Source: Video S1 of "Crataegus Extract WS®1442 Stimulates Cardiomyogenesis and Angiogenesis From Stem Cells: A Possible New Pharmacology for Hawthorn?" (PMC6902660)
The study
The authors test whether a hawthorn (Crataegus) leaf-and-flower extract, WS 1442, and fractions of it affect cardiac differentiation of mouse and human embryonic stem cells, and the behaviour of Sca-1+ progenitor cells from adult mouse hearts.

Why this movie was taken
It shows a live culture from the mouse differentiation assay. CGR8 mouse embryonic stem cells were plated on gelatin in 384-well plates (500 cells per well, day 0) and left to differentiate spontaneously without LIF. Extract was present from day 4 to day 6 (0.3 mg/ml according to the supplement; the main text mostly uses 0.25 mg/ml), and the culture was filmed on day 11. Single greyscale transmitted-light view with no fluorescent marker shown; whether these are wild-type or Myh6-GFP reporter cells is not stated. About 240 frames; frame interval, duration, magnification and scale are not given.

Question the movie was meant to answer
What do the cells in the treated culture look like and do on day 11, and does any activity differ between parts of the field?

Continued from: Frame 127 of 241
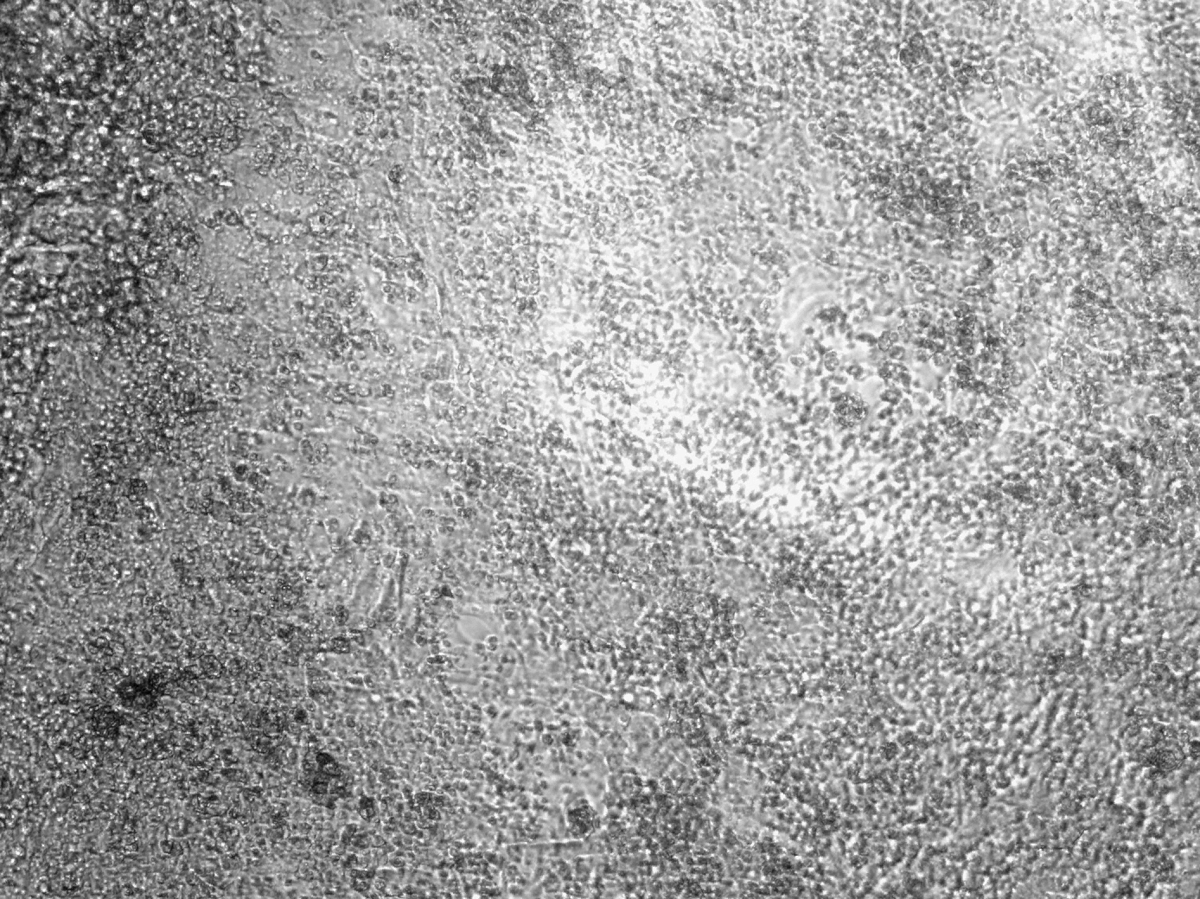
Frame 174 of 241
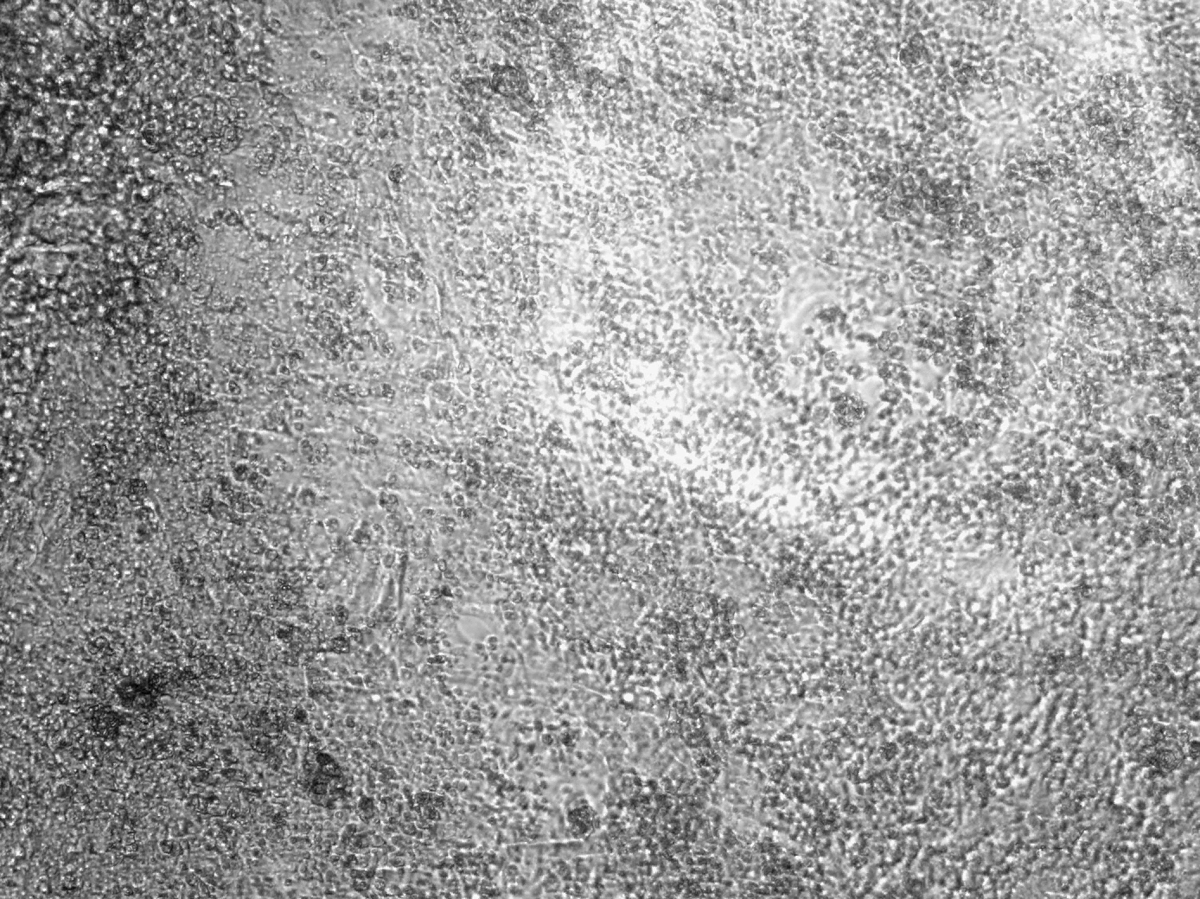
The beating tissue has kept its rhythm and nearly its resting form through five more cycles, so its cells are still restoring ionic gradients and supplying ATP between beats. Twitches come near frames 129, 137, 148, 157 and 166. Most intervals are between eight and ten frames, with one longer pause of a little over ten before frame 148. In the latest cycle the elongated cells and their neighbours shift within one frame step, stay displaced for a second frame and settle, and the tissue then rests through frame 174.

For the round cell at the border of the thinner zone, apparent strength varies with when a frame falls within the brief twitch. At frames 129 and 157 this side is caught near its fullest pull, at 166 while still shortening, so no alternation of strong and weak beats needs to be assumed.

At frames 128 and 147 the far side again leads and the thick edge follows, so the site of the drive has probably not moved, although the pacemaker-like cells themselves are not visible. The slight irregularity could reflect their variable return to threshold.

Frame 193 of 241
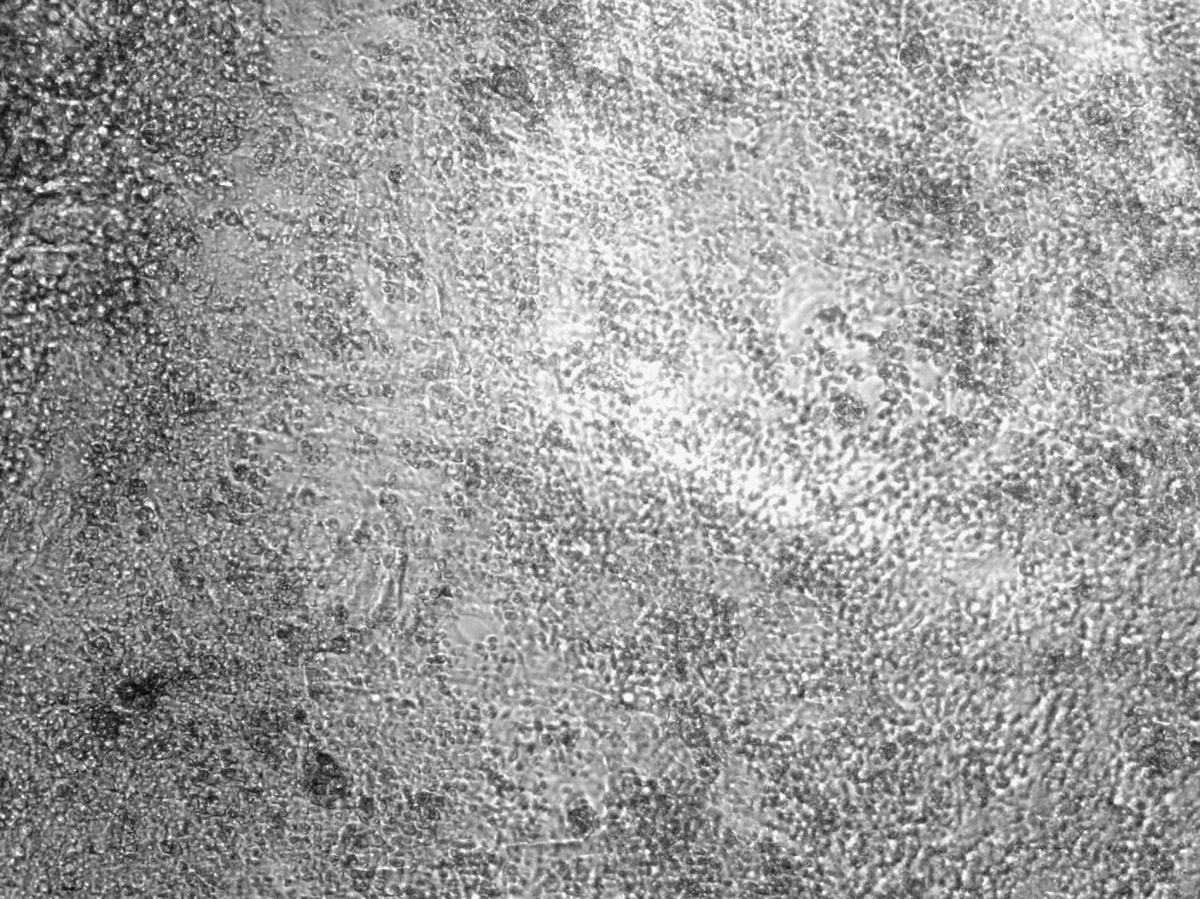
The contracting tissue keeps beating at about the same spacing, with twitches near frames 176 and 185, so its pacemaker-like drive has probably not slowed. Cells in the thinner zone move toward the middle, are largely back in the next frame, and settle over the following one or two.

The beat at 184-185 shows excitation crossing the culture. At frame 184 the far side and much of the middle are already contracted, while the thinner zone beside the piled-up mass has barely begun and the mass itself is almost at rest. One frame later these are at full pull and the far side is already letting go. Passive dragging alone would not leave such a clear gap between fully pulled and resting cells, so conduction through gap junctions with local contraction behind the front is the better explanation. The front probably crosses the field in about half a frame interval, which is why many beats seem to start everywhere at once.

At frame 193 a corner on the far side has just begun to move while all else rests, which is probably the start of the next beat.

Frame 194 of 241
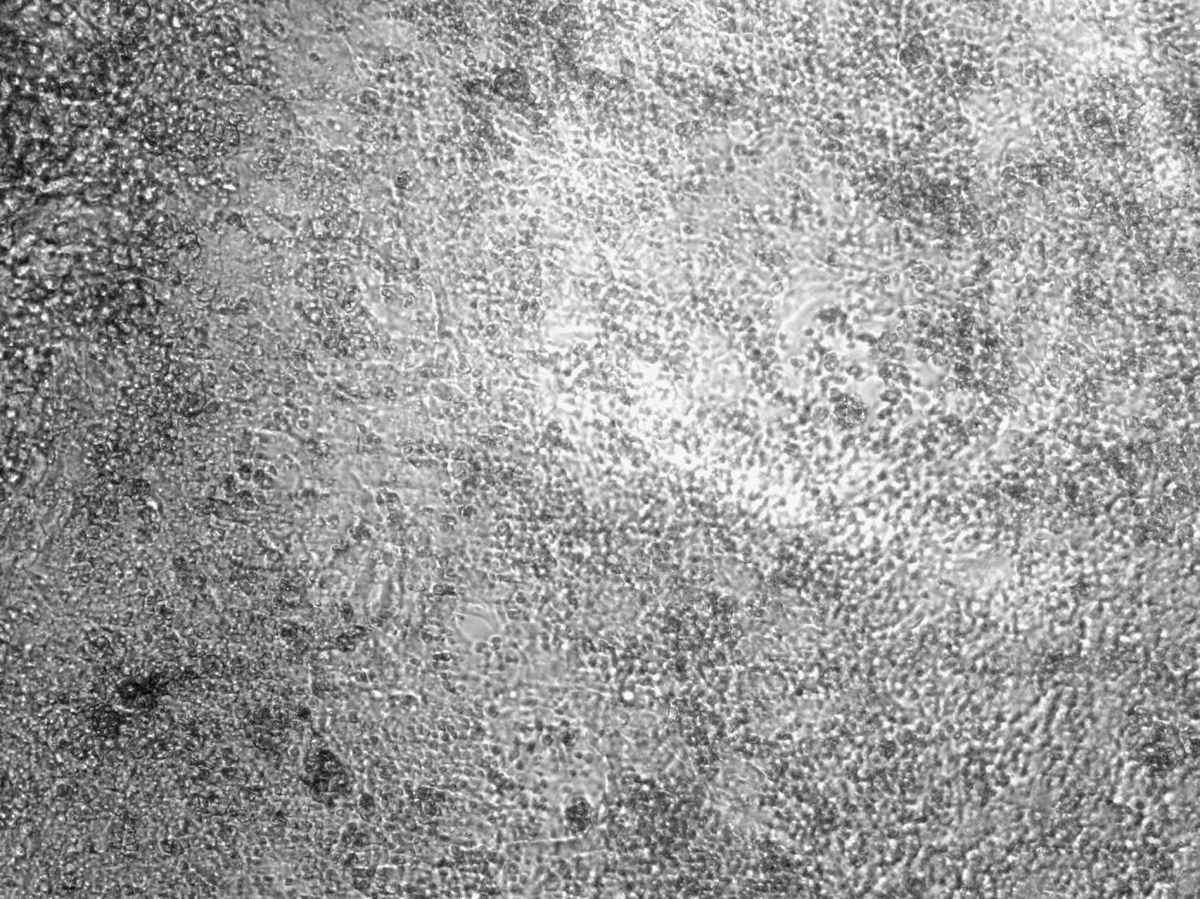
The contracting tissue carries out the twitch that was just starting, going from near rest to full displacement almost everywhere within one frame step. The dense round cell at the border of the thinner zone, the row of dark cells, the smooth patch and the piled-up mass are all pulled away from the thick edge, while cells at the far side move the opposite way. A dark clump beyond the thinner zone moves toward it. Opposing movements like these point to active shortening between the borders, which sideways drift of the dish would not produce, and the large clump near the thick edge hardly moves.

Cells draw together most in a band beside the piled-up mass and in patches farther across, while the outer part of the mass spreads slightly. This suggests that the muscle lies mostly in the band and patches, and that the outer mass is mainly pulled, although changes in focus blur that distinction. The elongated cells soften in focus at the same moment. Muscle shortens at nearly constant volume, so contracting cells must thicken, probably tilting themselves and passive neighbours. Release has not yet been seen for this beat.

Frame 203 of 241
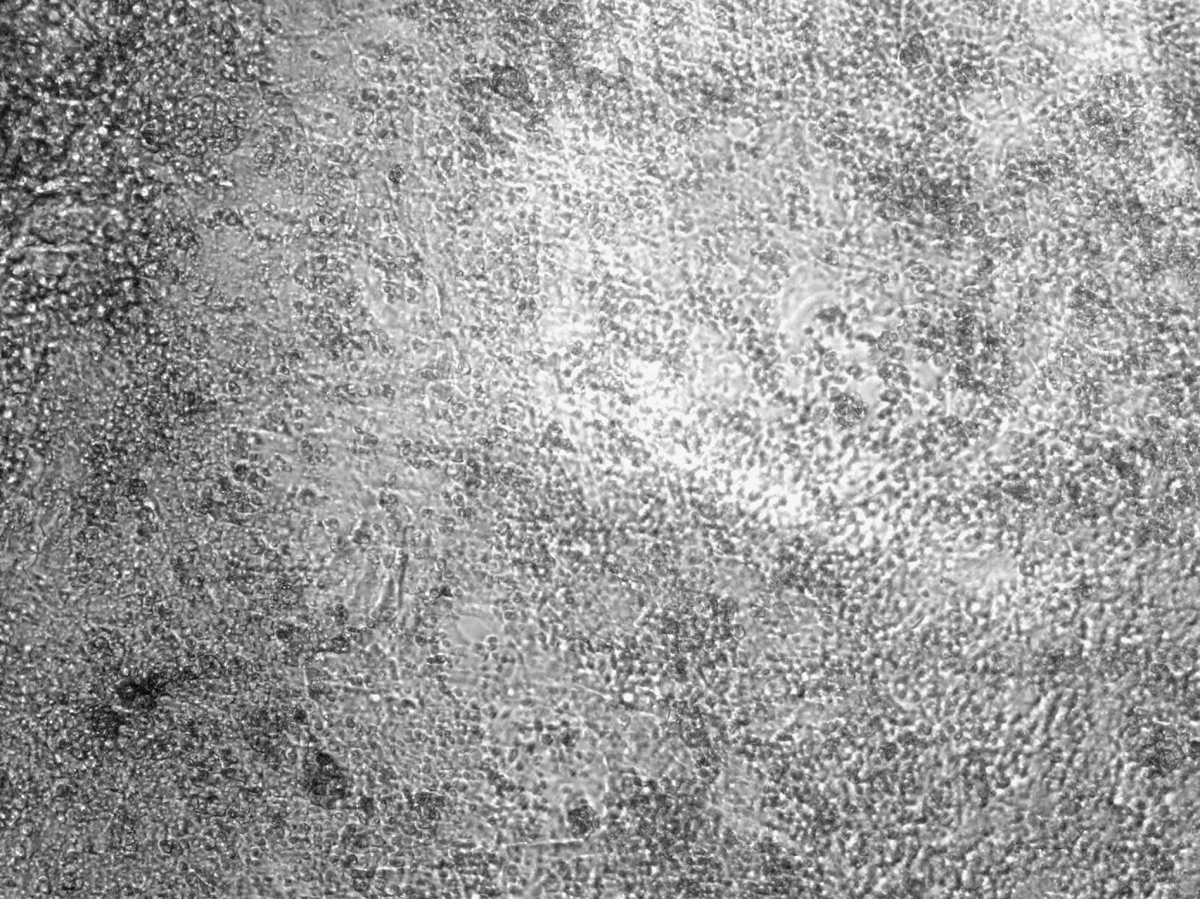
The contracting tissue has let go of the beat that peaked at frame 194, completing the cycle left open there. The dense round cell at the border goes most of the way back toward the thick edge within one frame step. The smooth patch, the elongated cells and the piled-up mass return the same way, while cells on the far side move back outward, away from the middle. Borders that were drawn together now separate, as expected when myosin detaches and stretched matrix and passive neighbours spring back, and this strengthens the case for active shortening between them.

From frame 197 through 203 the tissue is still, with the elongated cells in steady focus and no second, weaker beat. The relaxed phase therefore takes up most of the cycle, during which calcium stores can refill and pacemaker-like cells return toward threshold. The rest is already as long as in most earlier cycles, and no part of the far side has begun to move by frame 203.

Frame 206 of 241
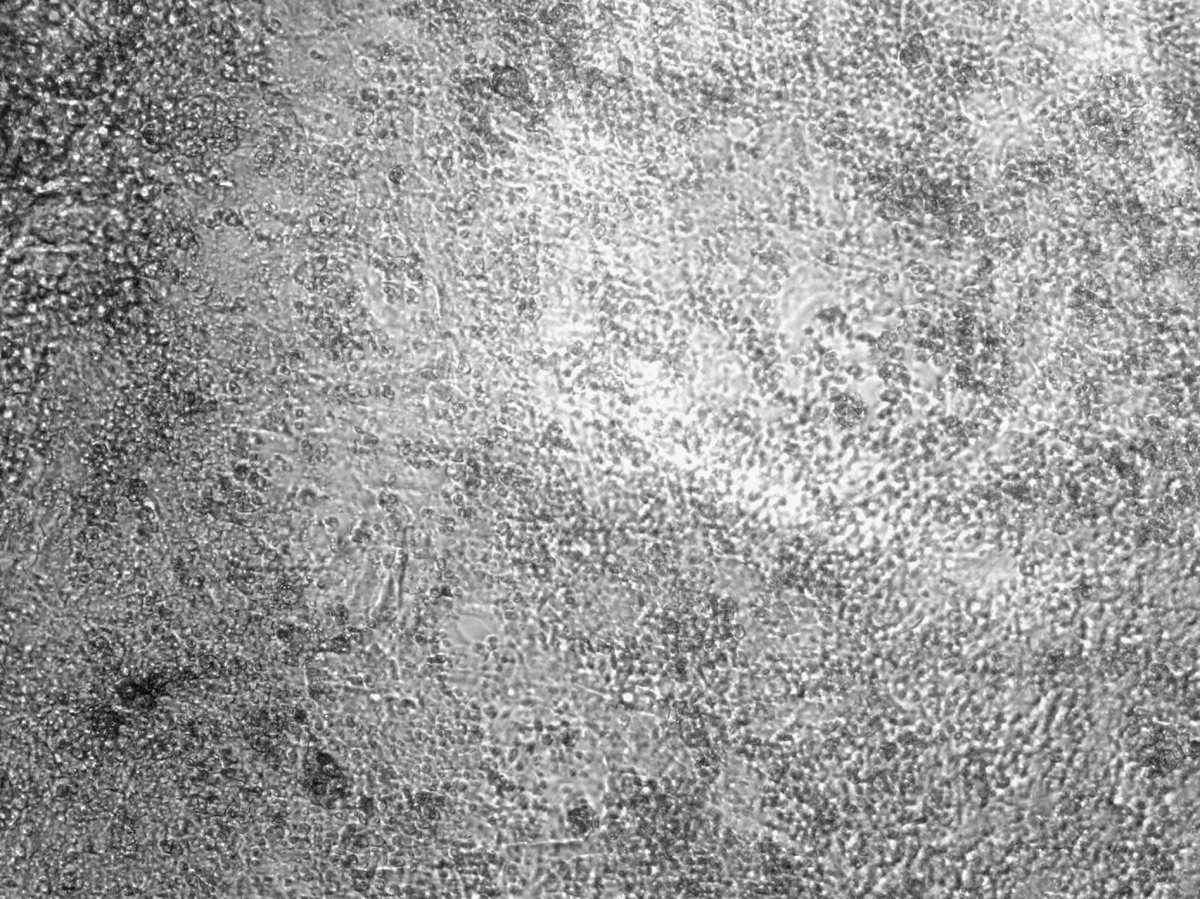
The contracting tissue fires another full twitch and releases it almost at once, so its pacemaker-like drive is still running. At frame 204 the dense round cell at the border is pulled toward the middle within one frame step, and the elongated cells soften in focus. Both are about halfway back one frame later and at rest by frame 206. Calcium release and most of its removal are therefore probably squeezed into about two frames, with little tension left over.

The piled-up mass clearly takes part, moving toward the middle with the thinner zone and returning with it, while far-side cells close in from the other direction. The same bands and patches draw together as at frame 194, so the same muscle is probably recruited each time. Release is again more advanced on the far side at frame 205, in keeping with excitation reaching it first.

This beat comes about ten frames after the one at 194, a little longer than the usual nine, with rest in between. The two beats pull nearly equally, so the longer pause gives no clear change in strength.

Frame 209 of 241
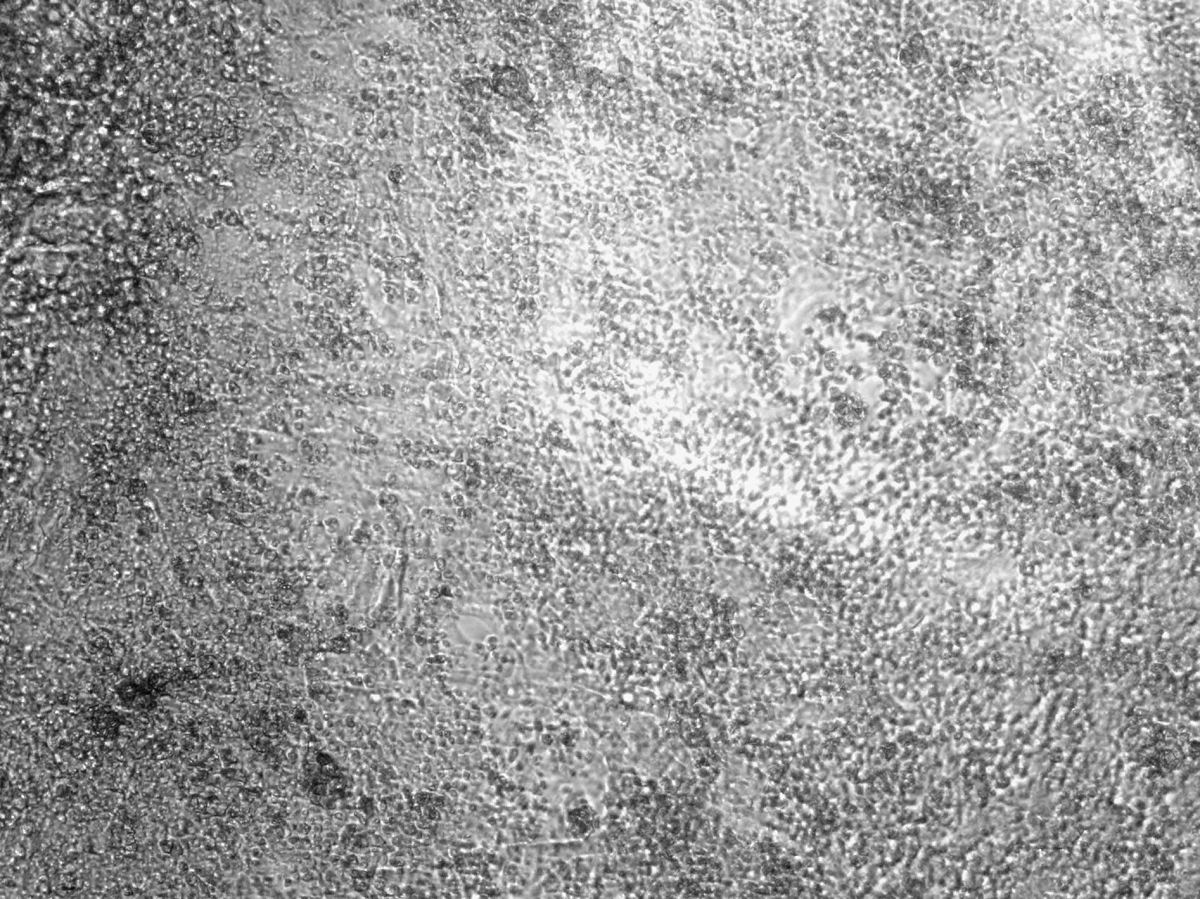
The contracting tissue stays relaxed between twitches, so the beat at frame 204 has left no visible lasting shortening. From frame 206 through 209 the dense round cell at the border, the row of dark cells, the smooth patch and the elongated cells all hold their places, and the piled-up mass keeps the same streaks and bright cells. Cytosolic calcium is probably low enough that few cross-bridges pull, while matrix and passive neighbours hold the tissue at its resting length.

With beats about nine to ten frames apart, the next would not be due for another four or five frames. This stillness is therefore the ordinary quiet part of the cycle, when pacemaker-like cells would be drifting back to threshold, and it gives no evidence that the drive has failed.

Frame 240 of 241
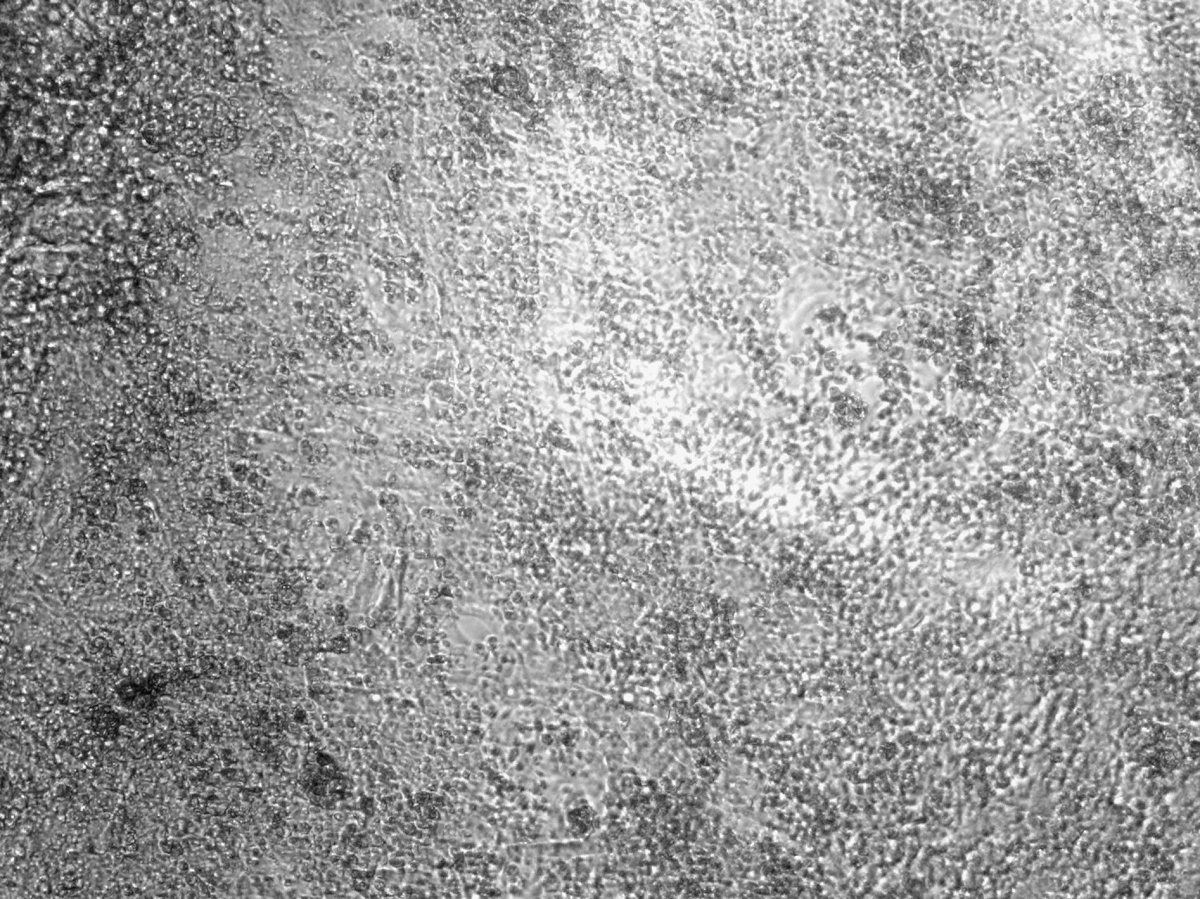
The contracting tissue is still beating near the end of the movie, with three more twitches near frames 214, 223 and 232. In the last of these, cells of the thinner zone are pulled together at frame 232, the dense round cell at its border shifts toward the middle, and the piled-up mass moves with them. Most of the pull is gone at frame 233 and the cells are nearly settled by 234, consistent with fast calcium removal. The tissue then rests through frame 240, with cells where they lay at frame 209.

The beats come about nine frames apart and pull nearly equally, so there is no sign of alternating strong and weak contractions. At frames 213, 222 and 231 the far side is already moving while the thick edge rests, so excitation still arrives from the same side as in the early beats, and the leading site has probably not moved.

Movement reaches nearly the whole culture, except the clump near the thick edge and the dark patch on the far side of the middle. This is cardiomyocyte-like activity; crediting the extract still requires untreated cultures.

